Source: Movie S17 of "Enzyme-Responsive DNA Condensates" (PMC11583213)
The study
The authors build cell-free, porous droplets (condensates) from synthetic DNA nanostars, load them with fluorescent nucleic-acid strands bound to anchor strands, and add enzymes that act on those strands.

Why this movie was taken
A condensate was prepared with two concentric compartments, and excess unbound strands were captured by a stopper strand. Cyan (Atto 488) marks a 25 nt uracil-containing DNA strand, the substrate of UDG, placed in the core; magenta (Atto 647) marks a 40 nt RNA strand, the substrate of RNase H, placed in the outer shell. Both enzymes were added (RNase H 25 U/mL, UDG 150 U/mL) at 30 °C. Panels, left to right: bright field, cyan, magenta, merged fluorescence, fluorescence over bright field. The printed clock runs from 0 to 201 min. Scale bar 10 µm.

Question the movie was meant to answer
How do the two fluorescent signals and the condensate itself behave over time after enzyme addition?

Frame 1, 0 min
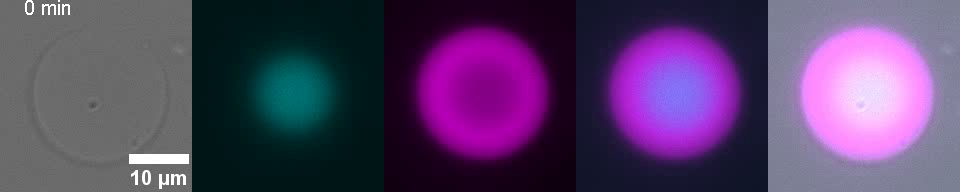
The object is a cell-free droplet built from synthetic DNA nanostars, branched DNA assemblies that link into a porous network. Anchor strands in the network hold labelled nucleic acids by base pairing, so the droplet carries two enzyme substrates in different places. UDG cuts uracil bases out of DNA, and the resulting abasic sites weaken a duplex until the short strand can let go. RNase H cuts RNA paired with DNA, so fragments, with their dye, should come free and diffuse away. The scaffold itself is presumably not a substrate, which lets the experiment ask whether each compartment empties on its own schedule while the droplet survives.

At 0 min both cargoes are still in place. The uracil-DNA strand fills a core roughly 12 µm across at half brightness, with a soft edge, and the RNA strand is strongest in the surrounding shell, reaching the rim of a round droplet about 22 µm wide. The weaker RNA signal over the core, about three quarters of the shell's, may come from shell above and below the focal plane, or from some RNA bound there, so the merged overlap does not prove mixing. Little RNA signal surrounds the droplet, consistent with stoppered excess and no obvious release yet. Bright field shows a smooth, intact boundary.

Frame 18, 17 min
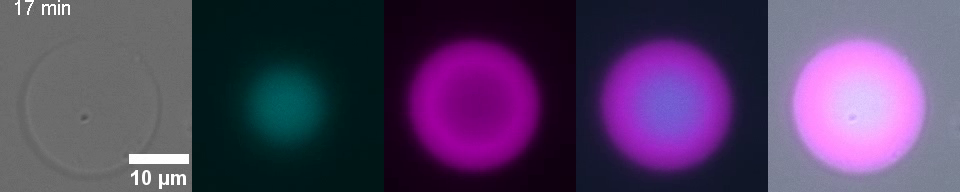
Both compartments have begun to lose label without changing their layout, and the core leads. From 0 to 17 min the uracil-DNA core loses about 23% of its signal, starting at once, while the RNA shell holds level for roughly three minutes and then loses about 14%. This fits early enzyme action: UDG removing uracils until some strands let go, and RNase H cutting RNA into short pieces that escape through the pores. The RNA lag would fit enzyme still accumulating, or strands that need several cuts before release. Rim, middle and inner shell dim together, with no dark front advancing inward, so if cleavage is responsible, RNase H probably penetrates faster than it empties the shell. In another movie of this study, with 50 U/mL RNase H, the RNA visibly clears from the edge inward within minutes. Core fading would likewise require UDG to have crossed the shell.

Photobleaching could also give smooth fading, and this movie has no control for it. In companion movies in which only one compartment empties, as expected for one enzyme alone, the other kept its label for two hours or more, so bleaching and spontaneous unbinding are probably small if exposures were alike. The RNA signal around the droplet falls, so freed fragments do not visibly build up outside. The droplet stays round and about 22 µm wide, showing that the nanostar scaffold is holding.

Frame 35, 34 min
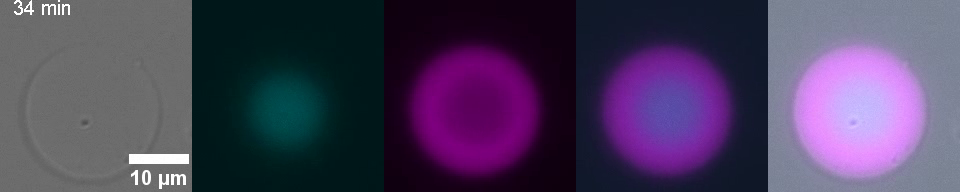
The droplet keeps losing both cargoes, the core at an unchanged fractional pace and the shell faster than before. From 17 to 34 min the RNA shell loses about 24% of its signal, up from 14%, and the uracil-DNA core another 23% without a clear change in width. Counted from the start, the core is still slightly ahead, with about 59% left against 66% in the shell. Rim and inner shell fade together. If enzymes cause this, RNase H and UDG are probably working throughout their compartments, with cutting or strand release, more than transport through the pores, setting the pace. A transport-limited reaction should instead erode the shell from outside inward. A constant fractional loss is what the core would show if every bound strand had the same chance of release at any time.

The uracil-DNA signal does not spread visibly into the shell, so strands leaving the core probably escape without rebinding there in large numbers. The weaker RNA signal over the core falls together with the shell, as expected if much of it is out-of-focus shell. The boundary stays round and about 22 µm wide, so cargo loss is not dismantling the nanostar scaffold.

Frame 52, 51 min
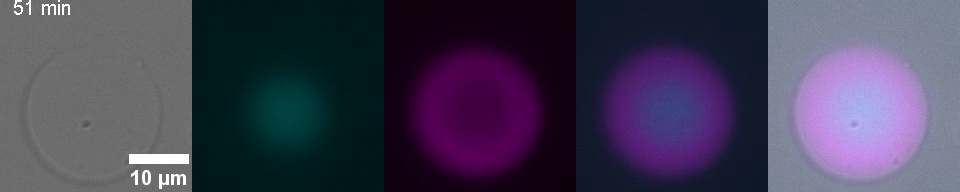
RNA loss now overtakes core loss. From 34 to 51 min the RNA shell gives up about 36% of its remaining signal and the uracil-DNA core about 25%, much as in earlier intervals. The two remaining fractions cross near 46 min, with each compartment a little below half full, and the overlap shifts toward the core dye. The amount of RNA leaving per minute peaks at about 35 to 45 min and has begun to ease by 51 min, although the fraction lost is still rising. Simple photobleaching under constant illumination should remove a constant or shrinking fraction, so this favours RNase H activity.

A delayed rise in RNA loss would fit a strand that needs several cuts before its labelled piece is short enough to unbind, or enzyme still accumulating in the network. The core shows no such delay. UDG may need only one or a few excisions per strand, or release of a weakened strand may be the slow step. The shell still dims across its whole thickness, without an inward-moving front, and the scaffold stays round and unchanged in size.

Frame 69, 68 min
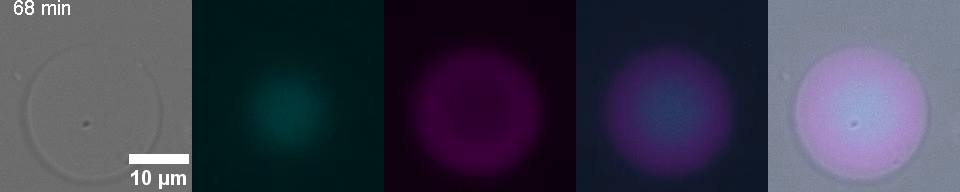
RNase H is probably still clearing the shell, which loses about 40% of its remaining RNA label between 51 and 68 min and now holds about a quarter of the starting signal. The decline is continuous, with no sudden burst, and the rim and inner shell fade almost together. The fractional loss has risen to about 3% per minute and levelled there, so simple photobleaching looks still less adequate. The amount shed is smaller than in the previous interval by nearly a third, so the supply of hybrid, more than a fixed enzyme capacity, probably now limits the reaction. A population of strands already carrying several cuts would give this pattern: slow at first, then a steady chance of release.

The uracil-DNA core loses about 21% and keeps its width, so the droplet's centre shifts further toward the core dye. UDG leaves the DNA backbone intact, so strands that have lost some uracils may stay paired and labelled, and the fade counts only those that have let go. The scaffold remains round and about 22 µm wide, so losing much of the shell cargo has neither shrunk nor loosened it visibly.

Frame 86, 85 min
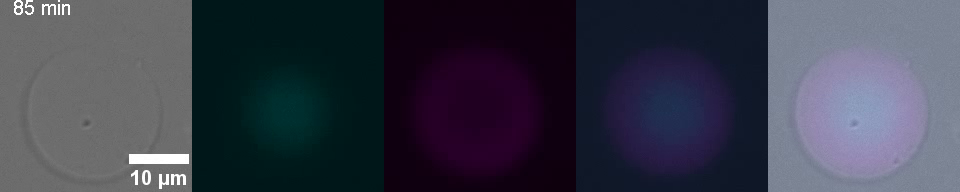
RNase H has probably stripped most of the shell's labelled RNA by now. About 43% of the signal left at 68 min is gone by 85 min, at the same fractional rate of about 3% per minute, leaving roughly 15% of the starting label. The ring grows faint but keeps its form: the signal over the core is still about three quarters of the ring's peak, so RNA is being lost in near proportion everywhere, with the rim at most slightly ahead. RNase H spares the DNA half of the hybrid, so the shell's anchors should remain, bare or holding short undyed RNA pieces.

The uracil-DNA core loses about a quarter of its signal and stays the same width, so the centre now reads mostly as core dye. Core strands are not visibly moving outward to occupy the vacated shell. Either few are released at a time, or those freed are too damaged to pair again, or the shell's anchors do not accept them. The scaffold keeps its outline, so it evidently does not depend on the RNA cargo for its structure.

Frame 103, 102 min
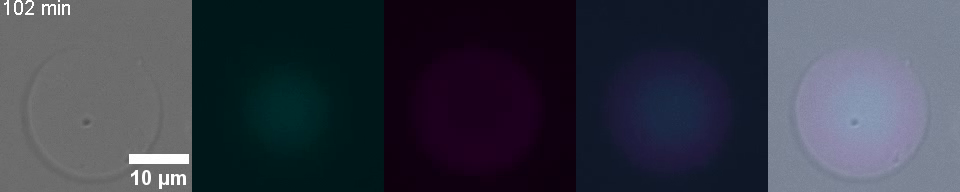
RNase H is probably working through the last of the shell's RNA, and the clearance is losing speed. Between 85 and 102 min the shell sheds about 37% of its faint remaining label, a much smaller absolute amount than in earlier intervals, and the fractional rate drops from about 3% per minute as the residue reaches roughly 9% of the starting signal. Cuttable RNA is probably running short, leaving some hybrids that RNase H reaches poorly or short labelled pieces that unpair slowly. The residue reaches the droplet's edge and the ring is now shallower, so what is left is held through the whole network and not concentrated in the shell's depth.

The uracil-DNA core loses a little over a fifth of its signal, at the pace it has kept since the start, and holds about 20% of its label without clear spreading or shrinking. The core is still losing a smaller fraction than the shell over the interval, but the gap is narrowing. UDG damage accumulating throughout the core would do this. The scaffold is unchanged in outline.

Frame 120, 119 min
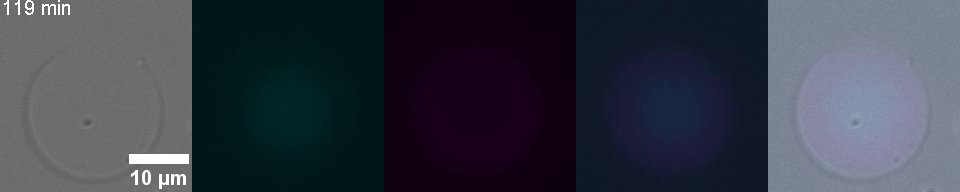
The system has entered a slow phase in which the uracil-DNA core loses a slightly larger fraction of its label than the almost empty shell. Between 102 and 119 min the core fades smoothly by about 20%, close to its earlier pace, to roughly 16% of its starting signal. UDG is probably still removing uracils throughout the core until weakened strands unpair, since a reaction confined to the core's edge would shrink it. The core's edge looks softer because a very faint, even haze of core dye over the shell is no longer falling. That haze may be a few strands or only background.

The RNA shell dims by only about 15%, leaving a faint disc at about 8% of the starting signal that still ends at the droplet boundary. RNase H has probably used up most of the accessible hybrids, and what remains may be poorly cut RNA or short labelled pieces still paired to anchors. A companion movie in which only the RNA is cleared also leaves a small RNA residue that fades slowly, so the slow remainder is not peculiar to this droplet. The scaffold stays round and about 22 µm wide, so the near-complete loss of shell cargo and continuing core loss leave it mechanically intact.

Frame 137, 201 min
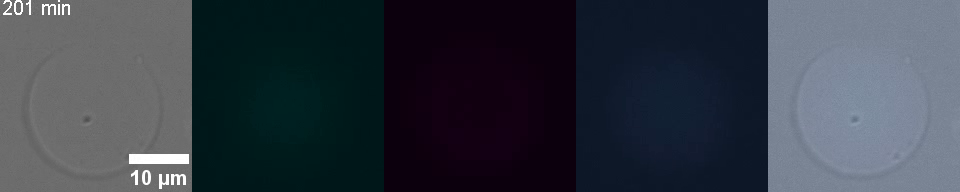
Both compartments keep emptying slowly over these 82 minutes, the core less completely, and the scaffold outlasts its cargo. The shell's residual RNA disc loses nearly 60% of its signal, is hard to see by 186 min and holds about 3% of the starting label at 201 min. The leftover label noted at 119 min was therefore slow to leave rather than permanently resistant, probably through late RNase H cuts or short labelled pieces slowly unpairing.

The uracil-DNA core loses about 40% and its decline slows, leaving a faint central haze near 10% of the starting signal, still about as wide as the original core though its edge is soft. UDG has probably damaged most strands enough for them to unbind, and the remainder may be partly cut but still paired, or partly background. The haze is too dim to show whether some DNA has spread outward.

From 120 min images are taken every five minutes instead of every minute, yet each compartment loses more per image than before. Bleaching by the exposures cannot explain that, although it may have helped earlier, since loss per minute did ease. The droplet remains round and about 22 µm wide, narrowing by less than 2% since the start, so the nanostar network holds without its cargo.

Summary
The droplet is a cell-free network of DNA nanostars whose anchor strands hold two enzyme substrates: uracil-DNA in the core and RNA in the shell. RNase H should cut hybridised RNA into pieces short enough to unpair and leave. UDG should remove uracils, weakening the core duplexes until strands let go. At 0 min both cargoes are in place. The core fades at once, at a near-constant 1.6% or so per minute, and leads until about 46 min, when both compartments are a little under half full. RNA loss starts after a lag of about three minutes, accelerates to about 3% of what remains per minute by 50 min and overtakes the core. By 85 min the shell keeps about 15% of its label and the core about 26%. RNA loss then slows, leaving a residue of about 9% at 102 min. At 201 min about 3% of the RNA signal and 10% of the core signal remain. The scaffold stays round and about 22 µm wide throughout, so neither loss dismantles the network.

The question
Both signals fall after enzyme addition, on different schedules. Their half-times are nearly equal, about 45 min, but the curves differ: the core falls by a steady fraction and tails slowly, while the shell RNA starts late, falls steeply between about 30 and 90 min and ends lower. The condensate itself keeps its boundary in bright field, and its width changes by less than 2% from 0 to 201 min. The movie answers the descriptive question clearly, best shown by the 0, 34, 51, 85 and 201 min frames. It does not by itself show the cause. Companion movies of the study help: where only the RNA is cleared, as expected for RNase H alone, the core keeps its label for two hours, and where only the core empties, as expected for UDG alone, the RNA shell keeps its label for nearly four. Bleaching and spontaneous unbinding are therefore probably minor, provided exposures were similar. The different rates also reflect different enzyme doses, strands, dyes and positions.

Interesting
The shell dims through its full thickness, with no front moving inward. RNase H probably penetrates faster than it empties the shell, so cutting or unbinding sets the pace. I am fairly confident, because another movie of the study, at 50 U/mL RNase H, does show RNA clearing from the edge inward within minutes. The dose is lower here (25 U/mL), but other conditions may differ too. Droplets of one size across a range of enzyme doses, or labelled enzyme, would test this.

RNA loss has a lag and accelerates, while core loss starts at once. Several cuts per RNA strand, or slow RNase H accumulation, could cause the lag. UDG has farther to travel yet shows no lag, which weakens slow entry as a general cause. The acceleration is clear, but its cause is uncertain. Varying RNA length and enzyme dose, and pre-soaking droplets with enzyme before magnesium activates RNase H, would separate these.

About a tenth of the RNA leaves much more slowly than the rest, and the ring, whose shape holds until about 85 min, grows shallower in this residue. Some hybrids may be hard to cut, or short labelled pieces may unpair slowly or rebind. Confidence in the slow residue is good, but low for its shape, because the signal is close to background. Background-corrected confocal profiles and photobleaching recovery of the residue would test it.

